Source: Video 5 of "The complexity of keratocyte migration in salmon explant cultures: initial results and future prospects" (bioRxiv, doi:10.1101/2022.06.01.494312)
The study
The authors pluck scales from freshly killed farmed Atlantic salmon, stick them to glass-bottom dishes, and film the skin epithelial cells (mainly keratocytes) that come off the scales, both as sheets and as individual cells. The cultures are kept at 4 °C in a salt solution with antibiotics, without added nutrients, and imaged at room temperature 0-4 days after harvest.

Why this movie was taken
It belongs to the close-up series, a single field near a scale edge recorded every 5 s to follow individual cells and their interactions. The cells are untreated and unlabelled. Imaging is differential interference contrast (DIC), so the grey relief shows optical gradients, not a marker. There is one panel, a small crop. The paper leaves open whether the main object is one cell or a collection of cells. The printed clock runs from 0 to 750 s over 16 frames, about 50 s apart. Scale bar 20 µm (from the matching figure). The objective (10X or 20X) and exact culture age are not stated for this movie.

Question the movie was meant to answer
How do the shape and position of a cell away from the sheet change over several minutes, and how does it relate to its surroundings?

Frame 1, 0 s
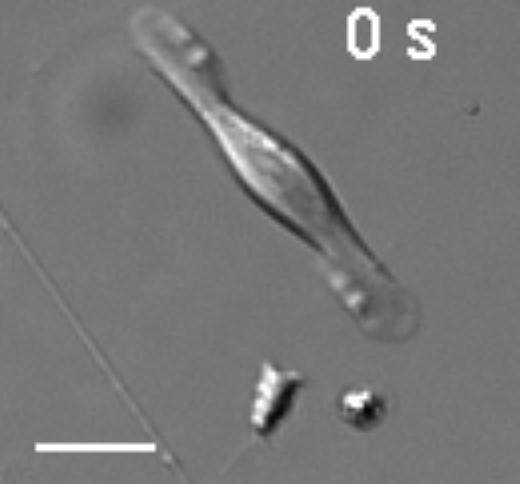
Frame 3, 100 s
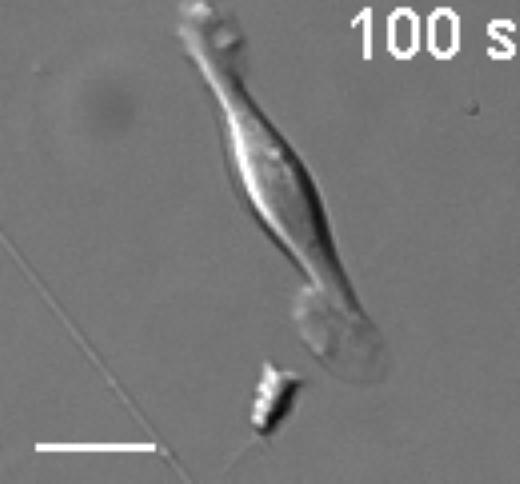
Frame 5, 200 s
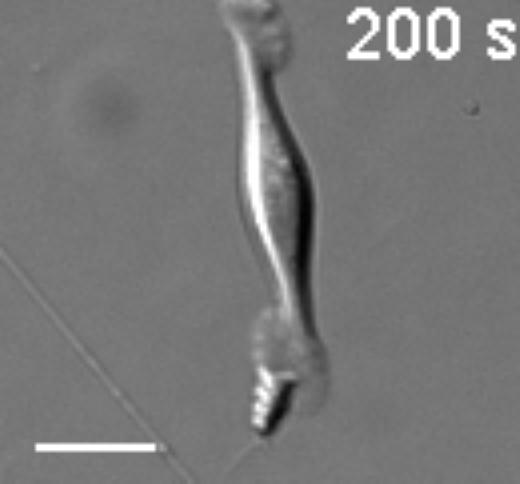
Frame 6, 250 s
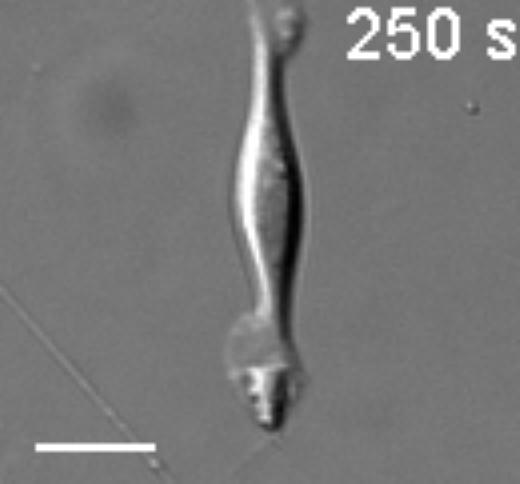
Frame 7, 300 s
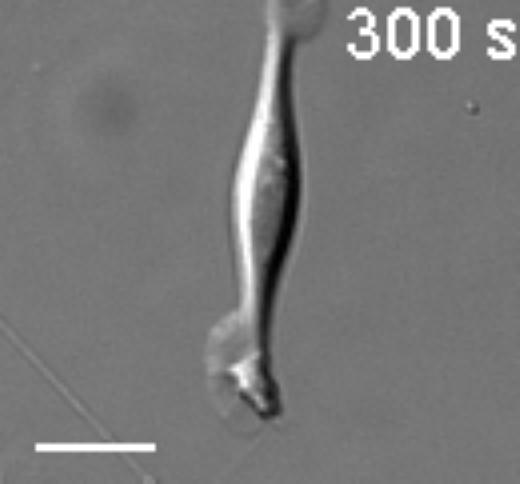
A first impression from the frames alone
A two-fronted rotor: opposed lamellae turn one spindle at near-constant rate with neither end winning. Frames: both pads crawl sideways in opposite directions for the whole record. They turn the spindle about 120° at roughly 7–9° per 50 s while its middle shifts only a few micrometres, and fixed specks on the glass rule out stage motion. Known: a solitary fish keratocyte usually keeps one front, and two fronts in one cell often resolve into one or pull the cell lengthwise. Inference: the narrow necks may isolate the ends enough for each to run its own front-rear polarity (thin leading flank, withdrawing trailing flank), while the taut middle turns two sideways crawls into torque. The rate stays steady through cargo capture and through folding of either pad, so it may be set by each pad's own speed rather than by load. One bipolar cell and two or more joined cells remain equally open.

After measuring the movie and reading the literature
Two opposed cell ends spin one spindle steadily
In one movie, one spindle of salmon skin cell material (one cell or several) turned about its middle through about 124 degrees in 12.5 minutes at a nearly steady rate, with thin crawling pads on opposite sides of its two ends, a rotation and a suggested cause that the authors already report.

What cannot be decided comes first. This is one spindle in one movie, sampled every 50 s. Whether it is one cell or several, which end exerts force, whether a heavier load would slow it and whether the rotation lasts were not testable with these files.

What is seen is clear. A slender spindle with a thick belly, two necks and a thin, lamellipodium-like pad at each end turns on the glass through 124° in 750 s. All 15 steps go the same way, by 6.9-9.3° each, and a straight line fits with a residual of 0.7°. The axis lines cross within 1.5 µm of one point, and that point shifts by up to about 3.6 µm, mostly early. Specks on the glass stay put in the frames checked. Seen along the spindle's own axis, the pads lie on opposite flanks, each toward the side its end is moving. By measurement the leading side reaches further in 15 of 16 frames at the bottom and 13 of 16 at the top. The four contrary values lie near the particle, clock text or a speck, and some agreeing values are contaminated too.

The simplest reading is that two sideways crawlers turn one body. It is an inference, at about 75%. The midline stays nearly straight and does not show which part drives. The upper pad is partly hidden in about frames 3-12, so one driving end with an anchored middle remains possible. The rate fell slightly, from 10.3 to 9.7°/min, after the particle was reached, so 'independent of load' is not supported. The pads' arc speed, about 5.5 µm/min, is within the range but below the median of the single cell in Video 4. Separate polarity systems held apart by the necks are untested. DIC shows one belly and no countable nuclei.

The source paper already describes a rotating cell or collection of cells, 'seemingly caused by a combination of keratocyte cells migrating in opposite directions'. Fig 4 prints every frame and Fig 2 shows the even fan about a fixed centre. Only the numbers are added here. The scale bars of Fig 2 and Fig 4 disagree about two-fold for this object, so lengths and speeds need care.

No second rotor was seen in five other movies, of which only three are fast enough. A single-cell model has a rotational state, and raised bridge cells between adherent keratocytes are known; neither paper showed this two-pad rotor in the passages read.

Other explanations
(a) One pad drives and the other is swung, with an anchored middle fixing the pivot: against, a leading-side sheet at both ends; not excluded, because of 50 s sampling and the cropped upper pad. About 20%. (b) Stage motion, drift or flow: specks fixed in the frames checked; about 2%. (c) Pull by thin threads seen in the field: by eye the lower-left line sweeps out of the field without joining the spindle, and turning starts before the particle is reached; not measured; about 3%. (d) A brief stage before one end wins: separate from the cause and fully open, since the movie stops at 750 s with both pads present.

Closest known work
Nearest, opened: the source preprint 10.1101/2022.06.01.494312 (no PMC id), same object and same proposed cause; left as new are only the numbers for one spindle (angle, rate, pivot, pad sides). PMC5705165 (passages opened): model of a motile cell that can lock into a rotational mode; same, lasting rotation; differs, a model of one cell, with no two-pad spindle in the passages read. PMC8918985 (passages opened): in fish keratocyte sheets, non-adherent cells bridge adherent leaders and followers; same, adherent ends joined by a raised middle; differs, no rotation in the passages found. Search abstracts only, not opened: PMC9943890 (rotation of free T84 colonies), PMC5382290 (rotating border cell clusters), PMC12582641 and PMC6050267 (rolling of the keratocyte body and stress fibres, a different axis), PMC6396918 (keratocyte pairs turn before touching). Other rotating-pair and rotating-keratocyte work is recalled only and was not retrieved.

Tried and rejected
Distance-transform belly tracking failed in frame 1 (broken mask), so the 8 µm jump it gave is not used; the pivot comes from axis-line crossing. Midline bending as a test of the driver was inconclusive. Load independence rejected as a claim: small slowing, one small particle. Pad-extent values near text, crop or particle are unreliable in both directions. Slow overview movies rejected as a repeat test. Fig 2 does not extend the record.

